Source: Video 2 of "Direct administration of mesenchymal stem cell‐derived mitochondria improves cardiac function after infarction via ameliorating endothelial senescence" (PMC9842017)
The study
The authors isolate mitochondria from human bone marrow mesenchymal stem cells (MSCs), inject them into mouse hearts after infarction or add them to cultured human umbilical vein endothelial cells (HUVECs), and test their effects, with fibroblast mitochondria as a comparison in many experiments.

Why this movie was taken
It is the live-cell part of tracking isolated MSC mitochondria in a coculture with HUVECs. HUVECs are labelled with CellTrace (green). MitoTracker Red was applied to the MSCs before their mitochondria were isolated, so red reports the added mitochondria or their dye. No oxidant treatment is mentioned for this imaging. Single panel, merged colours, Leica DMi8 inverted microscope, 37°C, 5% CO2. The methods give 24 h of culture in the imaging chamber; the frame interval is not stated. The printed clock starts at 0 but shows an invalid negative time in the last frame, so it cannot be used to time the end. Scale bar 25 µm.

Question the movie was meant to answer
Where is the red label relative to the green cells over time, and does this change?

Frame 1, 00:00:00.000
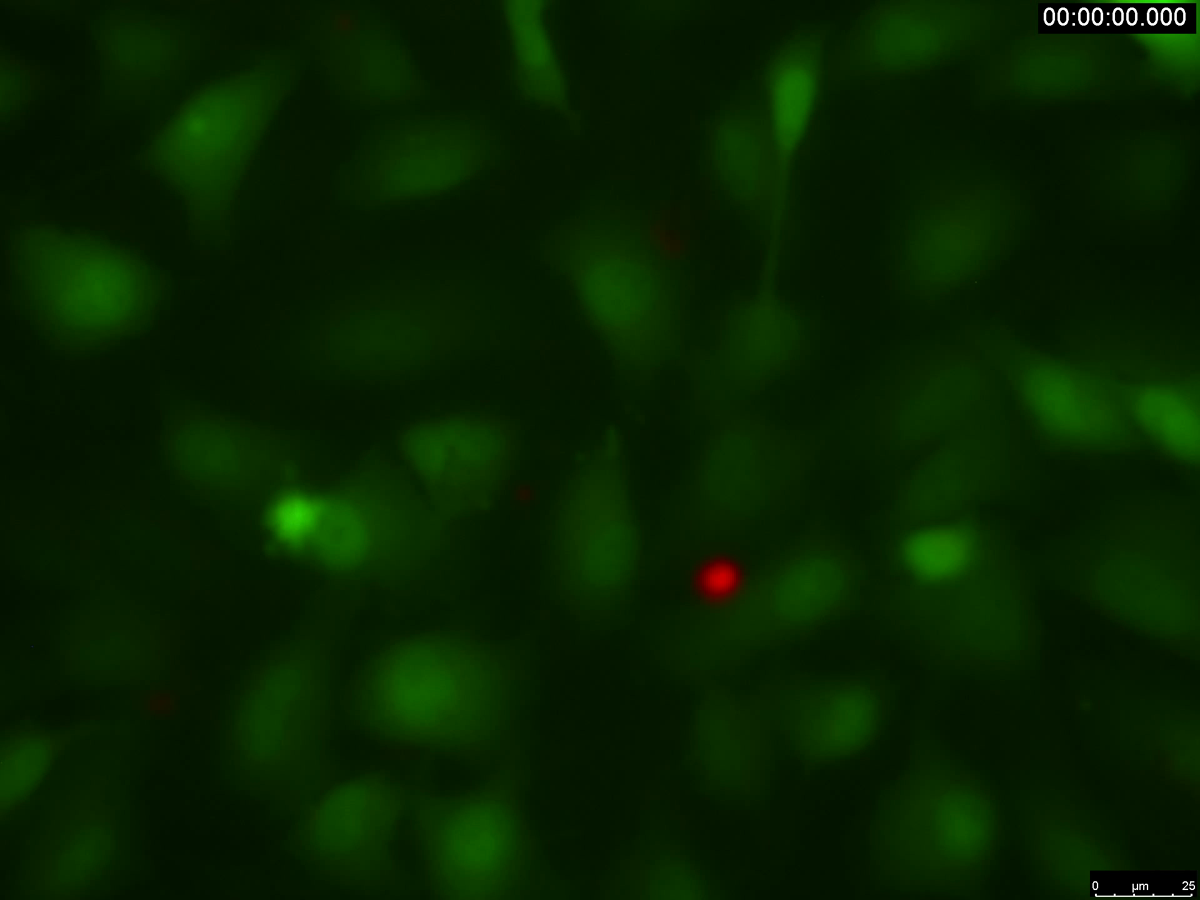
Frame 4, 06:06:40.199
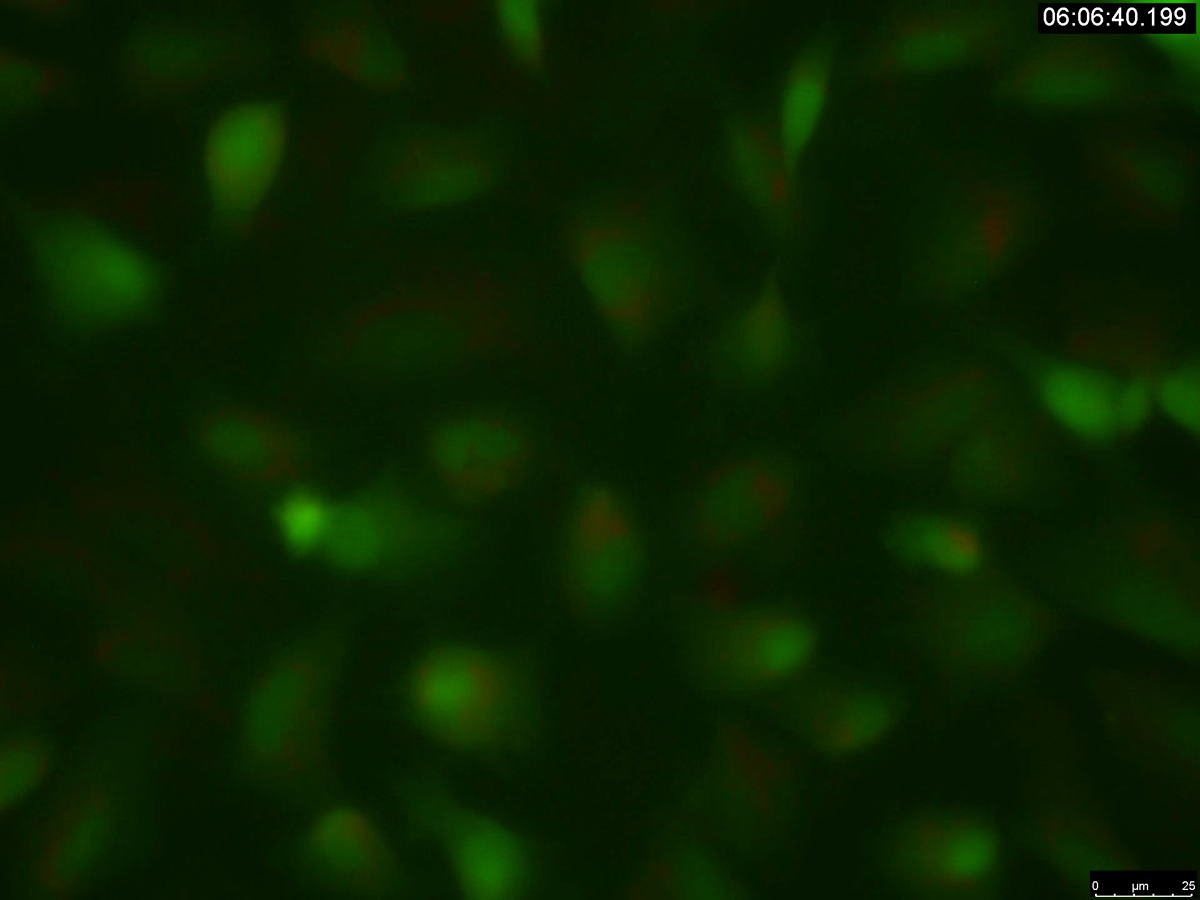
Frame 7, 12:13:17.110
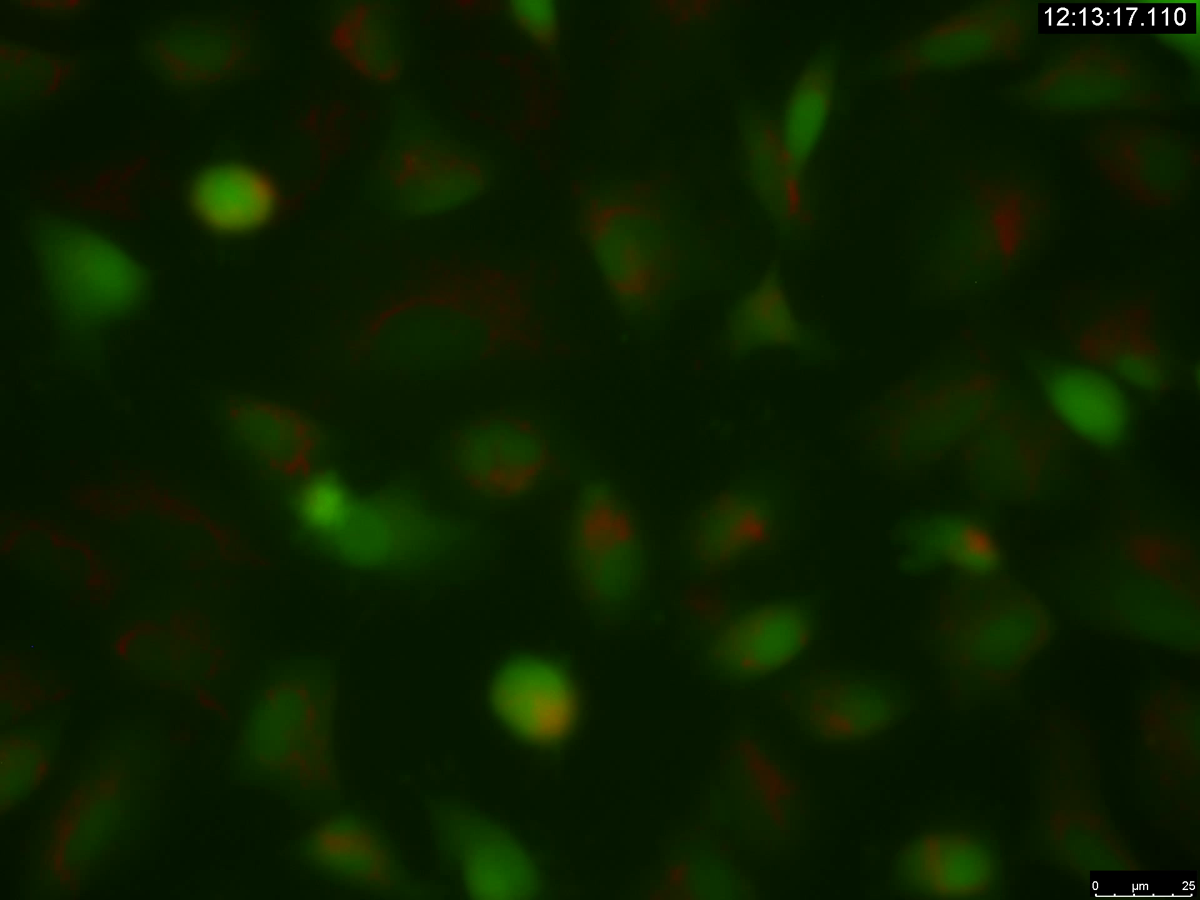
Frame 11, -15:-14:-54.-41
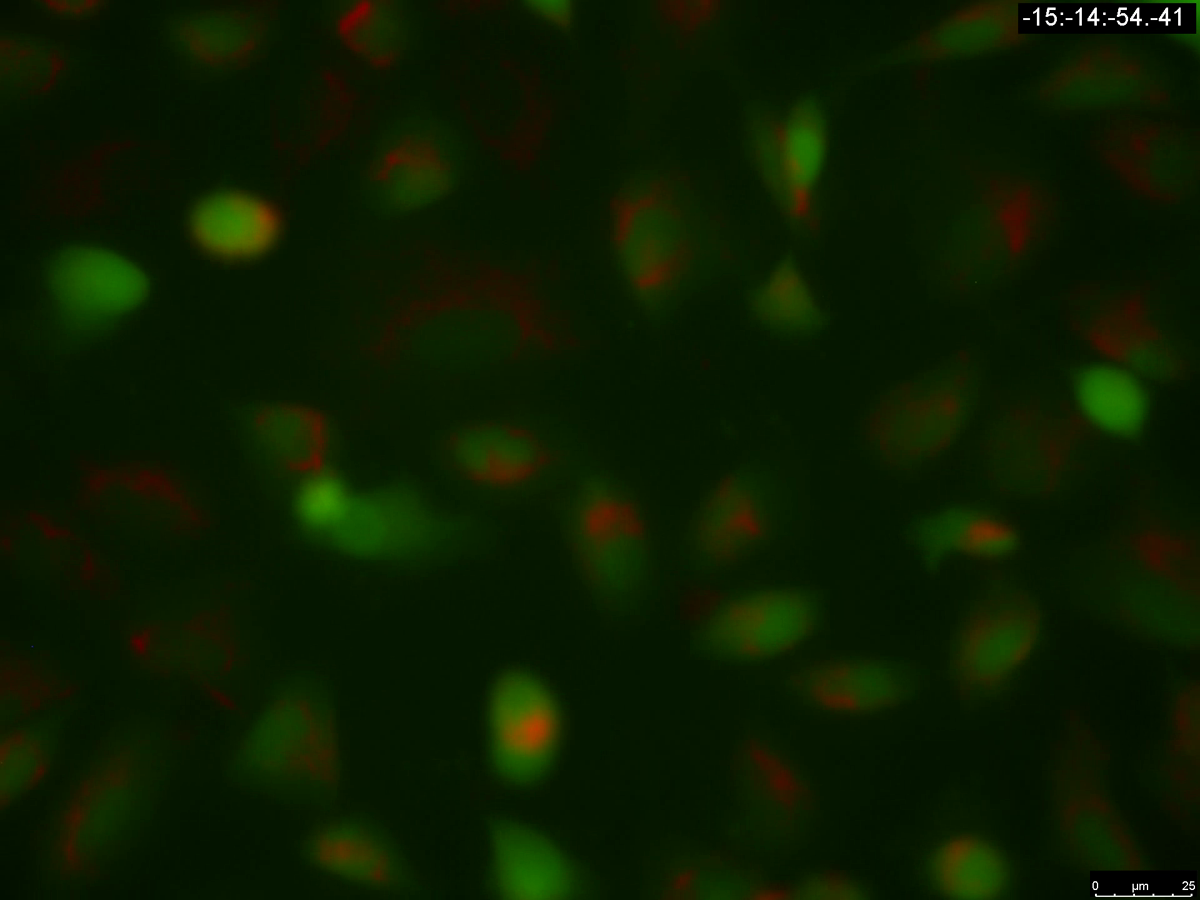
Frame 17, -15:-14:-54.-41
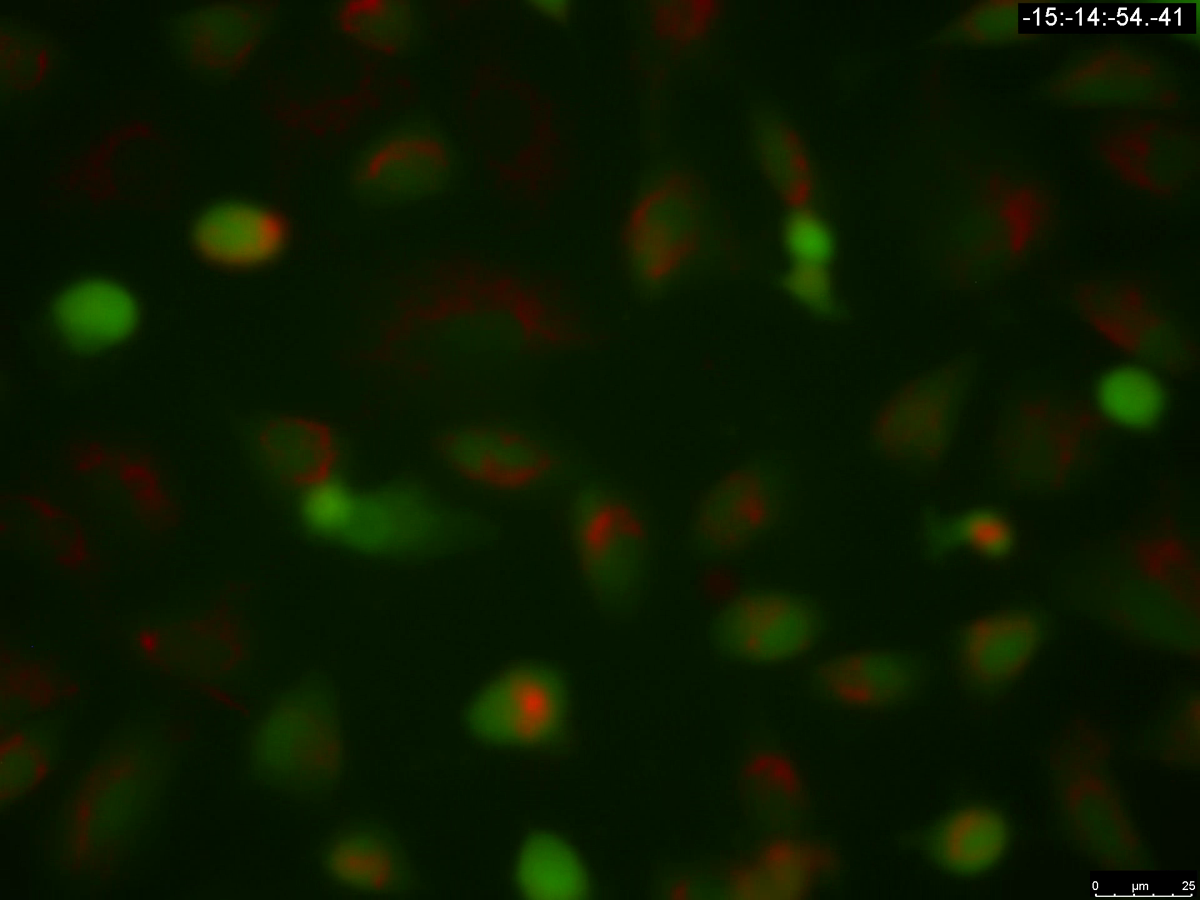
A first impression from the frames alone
Many HUVECs gain network-like MitoTracker together, with no visible particle supply and far more signal than the large body loses. Seen: after frame 1 the body fades without shedding visible pieces, while near and distant cells slowly gain arcs and threads around dark nuclei. No gradient centred on the body is obvious. The earlier notes estimate a field gain about ten times the body's loss in displayed brightness. Inference: discrete uptake should give puncta and unequal, stepwise gains, whereas gradual filling of many pre-existing networks fits a dissolved dye pool better. Further possibilities are relief of self-quenching as concentrated dye disperses, delayed oxidation if a reduced MitoTracker was used (form not stated), or many donor mitochondria too dim to see that fused with host networks. The signal does not identify mitochondrial origin.

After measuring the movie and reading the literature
Red dye, perhaps not mitochondria, lights recipient cells
In two films, 51 of 56 measured patches of green blood-vessel cells gradually turned redder, with a thread-like pattern and no visible stream of red particles, which suggests, but does not prove, that stain escaped from the added mitochondria and coloured the cells' own.

What cannot be tested here comes first: neither movie has a dye-free well, a supernatant-only well or a donor-specific marker, so the cause of the red signal is inferred.

Mitochondria isolated from dye-stained stem cells were added to green endothelial cells, and the paper presents the growing red signal as mitochondrial transfer. The first reader noticed that it grows like a stain developing. The pixels agree. At first, red inside cells is mostly green spill-over. Over 16 hours thread-like, perinuclear red appears. With masks drawn only from the first green frame, red/green rises more than 1.5-fold in 40 of 44 regions, and in 11 of 12 in Video 1, where no large red body is in view. Gains are gradual: 3 of 54 gaining regions put more than half into one interval. Four green regions in the main movie barely change, which argues against brightness scaling. The pattern brightens in place from about the third frame. The field gains about 28 times the displayed signal that the body loses.

One part of the observation needed correction. Early gain is higher near the body (rho -0.41). Position in the field explains this: the effect vanishes once distance from the image centre is controlled, is absent from the red/green ratio, and occurs in Video 1 too. Only six regions lie close to the body and the power is low, so a modest local contribution remains possible. All 22 distant regions gained by frame 5.

The best explanation is that MitoTracker CMXRos leaves the preparation and collects in the endothelial cells' own mitochondria, about 75% likely. Against it: dim particles would be missed (10-17 of 60 recovered), images are two hours apart, and the paper's fixed cells show red puncta and clumps, so some genuine uptake may coexist. The authors did describe a leak control, supernatant after 15 minutes at 4°C, but none of the seven figures shows its result, and the supplement's text lists none (images not viewable). It would not test hours of release at 37°C.

The principle is known. CMXRos from astrocytes or their medium stained neuronal mitochondria without donor mitochondria. What is left as new is the setting and a half-gain time of about 4-8 hours. This does not refute the paper's human-mitochondria staining or mtDNA data in hearts. The deciding test is mitochondria-free supernatant conditioned at 37°C, beside genetically labelled donor mitochondria and a dye-free well.

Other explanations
1. Many dim donor mitochondria taken up and fused into host networks: about 13%. For: dim spots are missed (10-17/60 recovered), frames are 2 h apart, Fig. 3b shows puncta, GFP-labelled isolated mitochondria were reported inside MCF-7 cells. Against: requires uptake and fusion in 51/56 regions with only 3/54 stepwise gains. Untested directly.
2. Mixture, real punctate uptake plus dominant dye redistribution: compatible with Fig. 3b; counted in the main explanation if the network is mostly dye.
3. Autofluorescence or stress signal: about 7%. For: no dye-free well; cells round up later; cell-free red also rises. Against: crisp network by 6-12 h and 4/44 green cells that barely change.
4. Bleed-through, photoconversion or display scaling: under 3%. Green falls while red rises; red gain does not follow green (rho 0.14, p 0.34 main; 0.43, p 0.065 in Video 1).
5. Delayed oxidation of reduced MitoTracker: under 2%. Methods name CMXRos M7512, not the reduced form (established knowledge).
6. De-quenching as the body disperses: may enlarge the budget mismatch in the main movie; not needed in Video 1.

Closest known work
Nearest: PMC13030966 (opened, passages). CMXRos moved from astrocytes and from conditioned medium into neurons and stained neuronal mitochondria, donor GFP-OMM did not; filtering or centrifuging reduced but did not abolish it. Same: contact-independent dye staining of host mitochondria. Differs: whole cells and medium, neurons, minutes to 48 h.
PMC10917768 (opened, passages): MitoTracker Red (M7512) moved to recipients, including from MSCs, far more than COX8a-GFP. Differs: whole cells, contact-dependent, little leak into wash buffer after four washes.
PMC6343292 (opened, passages): isolated GFP-labelled mitochondria reported inside MCF-7 cells; supports real uptake.
PMC12298701, PMC10426050, PMC12434451: search openings only.
Left as new: only the setting and time course, isolated MSC mitochondria on HUVECs with half-gain at about 4-8 h.

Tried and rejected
First body locator hit the scale bar; those body values were discarded and redone. A spot script failed, rewritten. The red-informed masks of checks were replaced by frame-1 green masks. The earlier 'no distance gradient' result did not hold with the new masks; the gradient was then traced mainly to field position, with low power. Stepwise gain, red rescaling, bleed-through and clear clipping of the body were tested and not supported. 'About ten times' fits frame 3; frame 9 gives about 28 times. Spot counts after frame 3 are not particle counts, because network knots are detected. Frames after 12 were not used for the claim.

